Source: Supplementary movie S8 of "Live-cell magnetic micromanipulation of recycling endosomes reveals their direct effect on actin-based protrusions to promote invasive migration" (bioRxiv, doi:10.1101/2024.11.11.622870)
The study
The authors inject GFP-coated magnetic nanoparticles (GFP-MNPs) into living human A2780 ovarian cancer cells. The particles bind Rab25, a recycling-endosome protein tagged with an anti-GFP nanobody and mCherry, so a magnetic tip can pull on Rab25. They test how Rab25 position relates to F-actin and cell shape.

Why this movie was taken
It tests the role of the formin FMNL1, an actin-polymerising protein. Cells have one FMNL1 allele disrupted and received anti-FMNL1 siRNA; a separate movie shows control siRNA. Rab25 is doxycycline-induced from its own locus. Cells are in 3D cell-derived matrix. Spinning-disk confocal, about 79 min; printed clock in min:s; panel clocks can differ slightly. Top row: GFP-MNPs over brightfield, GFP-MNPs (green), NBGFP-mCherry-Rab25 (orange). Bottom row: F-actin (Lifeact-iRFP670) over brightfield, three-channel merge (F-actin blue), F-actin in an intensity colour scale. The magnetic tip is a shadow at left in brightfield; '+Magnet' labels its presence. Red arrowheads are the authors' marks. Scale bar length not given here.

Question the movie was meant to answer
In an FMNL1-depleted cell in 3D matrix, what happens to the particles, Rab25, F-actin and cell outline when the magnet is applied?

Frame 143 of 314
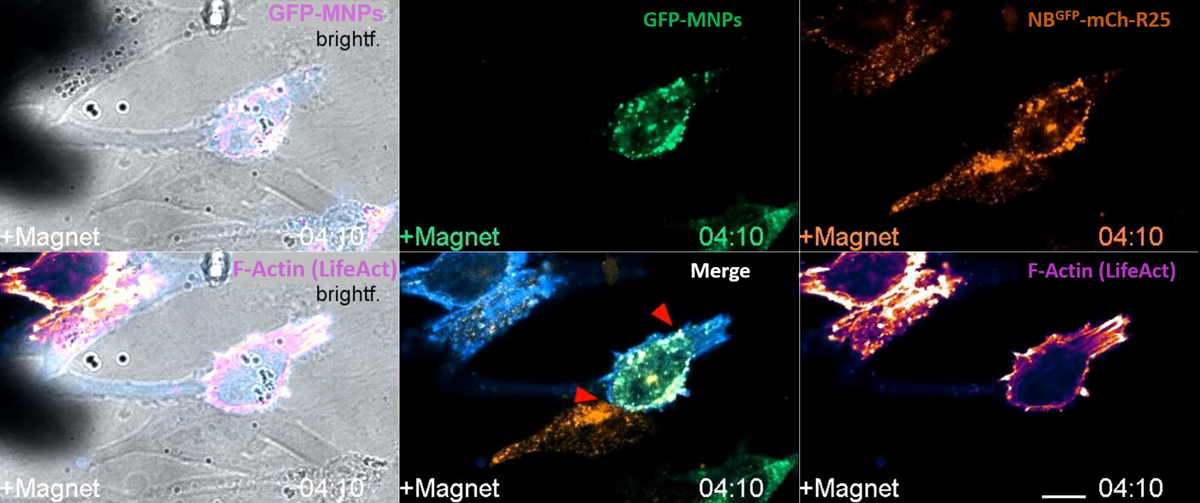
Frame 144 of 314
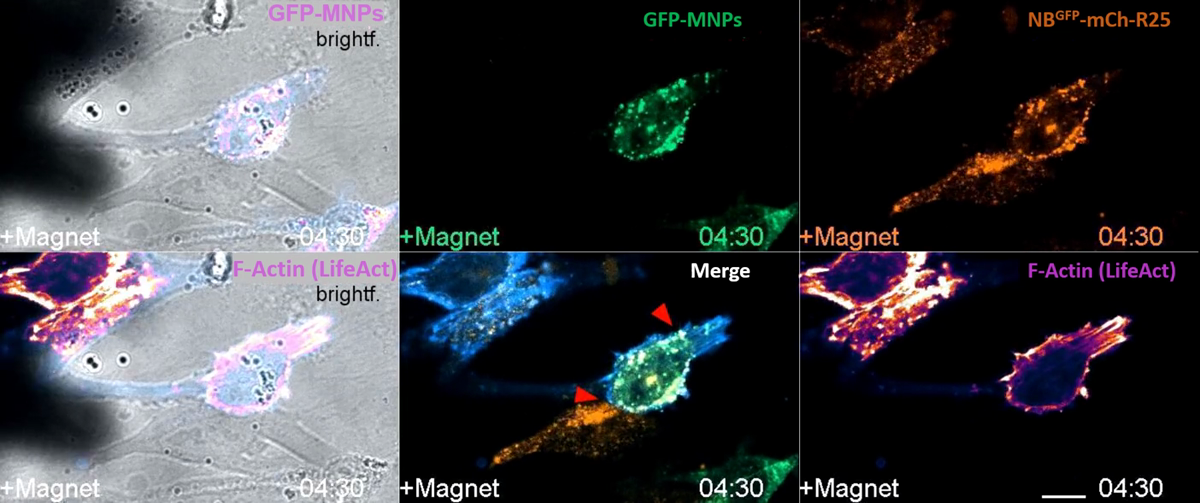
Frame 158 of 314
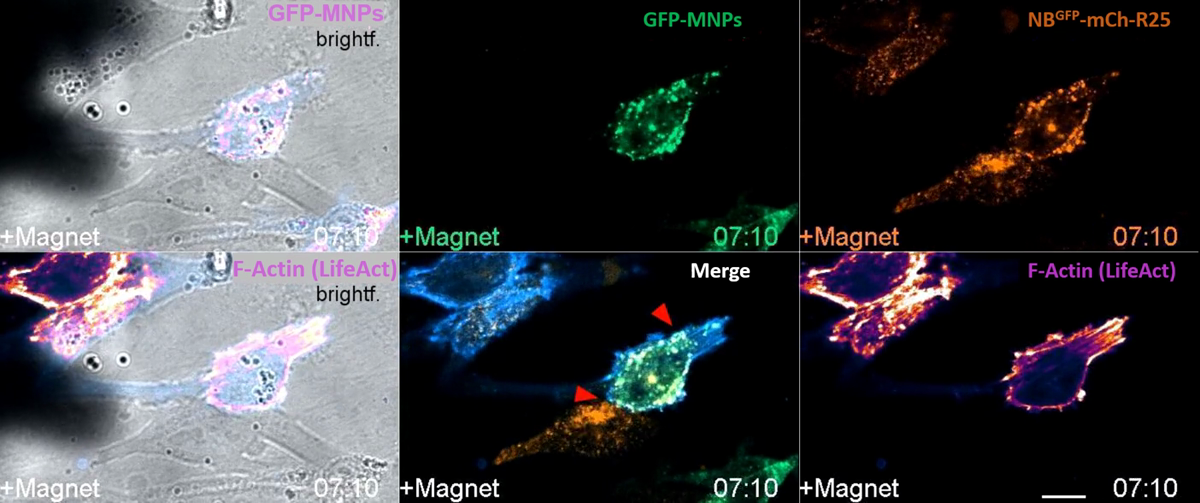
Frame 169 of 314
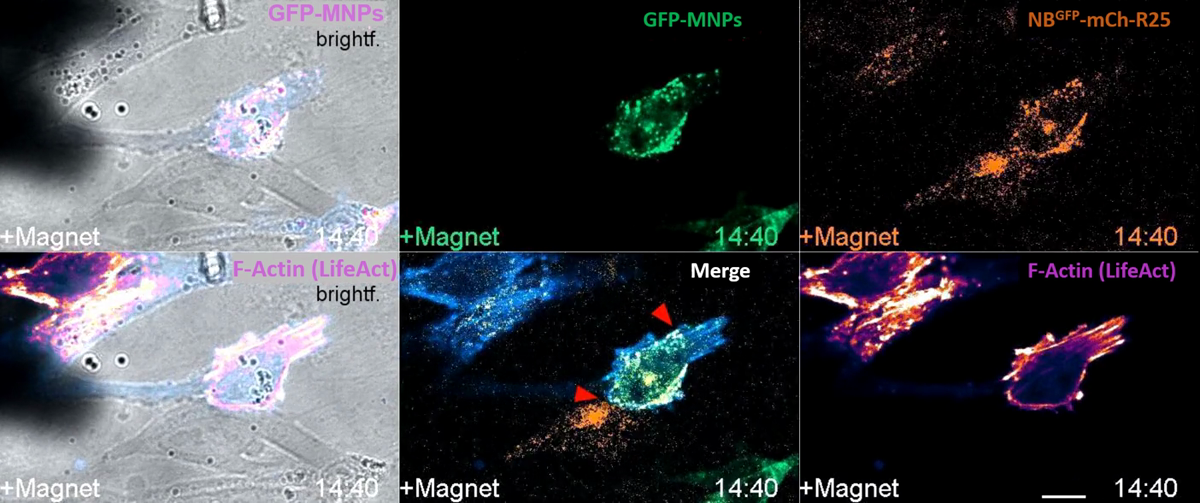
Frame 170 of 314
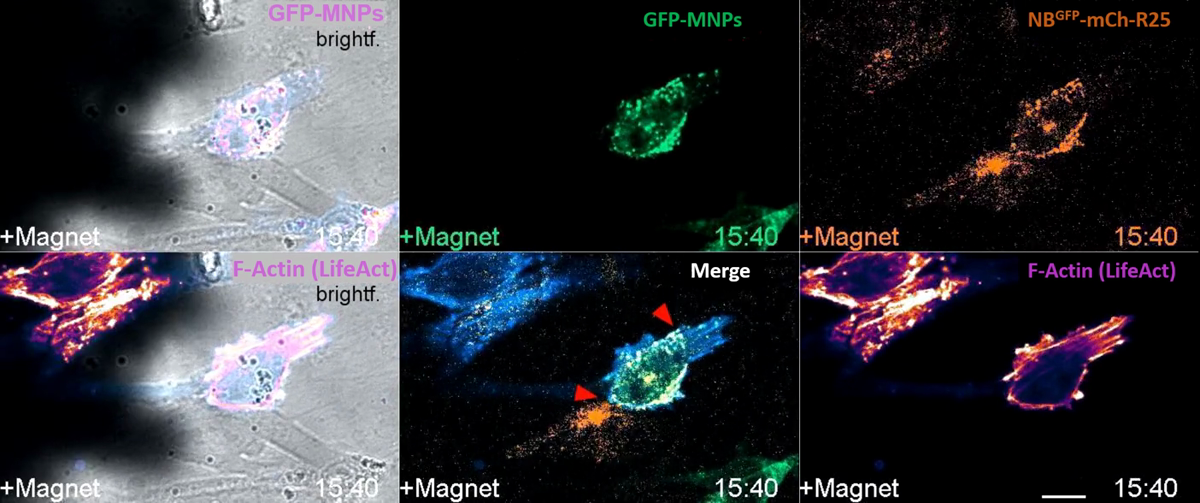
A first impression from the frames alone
The uninjected neighbour converts an elongated Rab25 field into one dense round ball, while a rounded granular contour appears there in brightfield. Seen: Rab25 fills a long tapering cell at 04:10 and becomes a compact bright centre that stays strong to the end while Rab25 fades in other cells. From about 38-54 min an oval outline with granular content becomes clear in brightfield in about the same place. Loss of dim signal can hide the tail but does not easily explain the bright compact centre. Known: Rab11-family endosomes cluster around the centrosome and can reorganise there at mitotic entry. Inference: the cell may be retracting and rounding, entering prophase, or responding to stress. If the contour is its nucleus coming into view, the ball may be a pericentriolar compartment.

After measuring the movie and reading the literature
A bystander cell retracts and its Rab25 rounds
In one neighbouring cell with no visible magnetic particles, a long tail is pulled in over about an hour while a Rab25 endosome cluster that was already there becomes rounder; most of the apparent condensing into a "ball" can be produced by bleaching and display clipping.

What cannot be tested comes first. The movie has no membrane, DNA or centrosome marker in this cell, one z plane and no raw intensities. Cause, cell-cycle state and net inward movement of Rab25 are therefore open, and none of three other movies opened shows the same pair of events.

In the one cell concerned, the well-established part is its shape. Brightfield, which owes nothing to Rab25 contrast, shows a long tail being pulled in over about an hour. A dark granule carried on the tip, together with the earlier Rab25 tip, gives about 115 pixels of retraction, roughly 27 um if the bar is 10 um, ending near 65 minutes. The "rounded granular contour" is already visible inside the old outline at about 38 minutes. The retracting rear then collapses onto it, and the Rab25 spot lies within it. It is best read as the edge of the same cell's body, though no marker proves that.

The Rab25 "ball" was present from the start as an elongated patch. Its aspect ratio at matched area falls from 3.00 to 1.24 by frame 254. When early frames are artificially dimmed and clipped, the aspect ratio stays at or above 2.18, so clipping alone does not give this rounding. The same test counts against the stronger claim. It reproduces the fall in radius of gyration and the rise in central signal, so these do not show endosomes gathering inward. After frame 254 the injected cell's central spot also rounds and brightens, so the final change is not specific; that control is unstable throughout. The display jumps at five frames, and the final core is saturated.

The tail appears to jump 23 pixels when the magnet arrives, but every cell decorrelates there, which suggests a recording gap or refocus. Mitotic entry is weakly supported: one spot and no spherical rounding. In S4 a particle-free cell's cluster brightens without rounding; in S7 a neighbour's stays broad; S5 cannot be judged.

The paper shows this neighbour at 0 and 75 minutes in Fig. 5D without comment. Figs 3, S8 and S12 concern particle-loaded cells, and S11 concerns depletion blots. Rear retraction with a rounded rear is published for A2780 cells in this matrix. The likely account is ordinary rear retraction with a perinuclear Rab25 cluster that becomes rounder: one cell, of a known kind, low interest. Unclipped stacks with membrane, centrosome and DNA markers would decide what remains.

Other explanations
1. Display, bleaching or focus accounts for the whole Rab25 change: about 0.2. It accounts for the vanished tail signal, the radius and central-fraction measures, and the last-window change, and S4 brightens similarly. It does not explain the brightfield retraction, and clipping alone does not give the aspect ratio; focus or tilt is not excluded.
2. Mitotic entry: about 0.08. One spot, no second pole, no spherical rounding seen; late G2 not excluded.
3. Stress, light damage or disturbance by the tip as the trigger (compatible with the main account): about 0.3. The largest tail step (23 px) falls at magnet arrival, but all cells decorrelate there.
4. FMNL1 depletion: untestable; no matched control neighbour.
5. Direct magnetic pull: under 0.03. No particle signal seen in this cell; the cluster does not move toward the tip.
6. Contour from another cell or plane: about 0.05.

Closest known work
Nearest opened: PMC6863396 (passages by keyword). Same: A2780 cells in cell-derived matrix with a retracting, rounded rear. Differs: the passages follow caveolae and RhoA, not Rab25.
PMC12227070, published source (passages by keyword). Same: perinuclear Rab25, "collapsed into a cluster" on FMNL1beta co-expression, and temporary contraction of particle-loaded cells. Differs: no account of this particle-free neighbour.
Not opened, listings only: PMC8933627 (Rab11 at mother centriole), PMC6163544 (RAB5 at spindle poles), PMC13337110 (ER around centrosomes in mitosis).
What is left as new: only the coincidence, in one cell, of rear retraction with a rounder Rab25 cluster. Six literature searches found no report of it; this is a limited search.

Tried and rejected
Radius of gyration and central signal fraction as proof of compaction: withdrawn, because a bleach-and-clip model reproduces them. Continued rounding after the rear stopped: withdrawn, because the injected cell's spot changes in the same last window. Injected-cell central spot as shape control: too unstable to rely on. Rab25 kymograph: spoiled by the printed label and the axis chosen. Automatic tip tracking after frame 162: unreliable. Tail snapped by the magnet: not supported, as all cells decorrelate at that frame. Contour as nucleus: disfavoured, because it merges with the retracting edge and encloses the spot. Intensity ratio to the injected cell (0.55 to 0.90) as bleach correction: unusable with clipping and saturation.

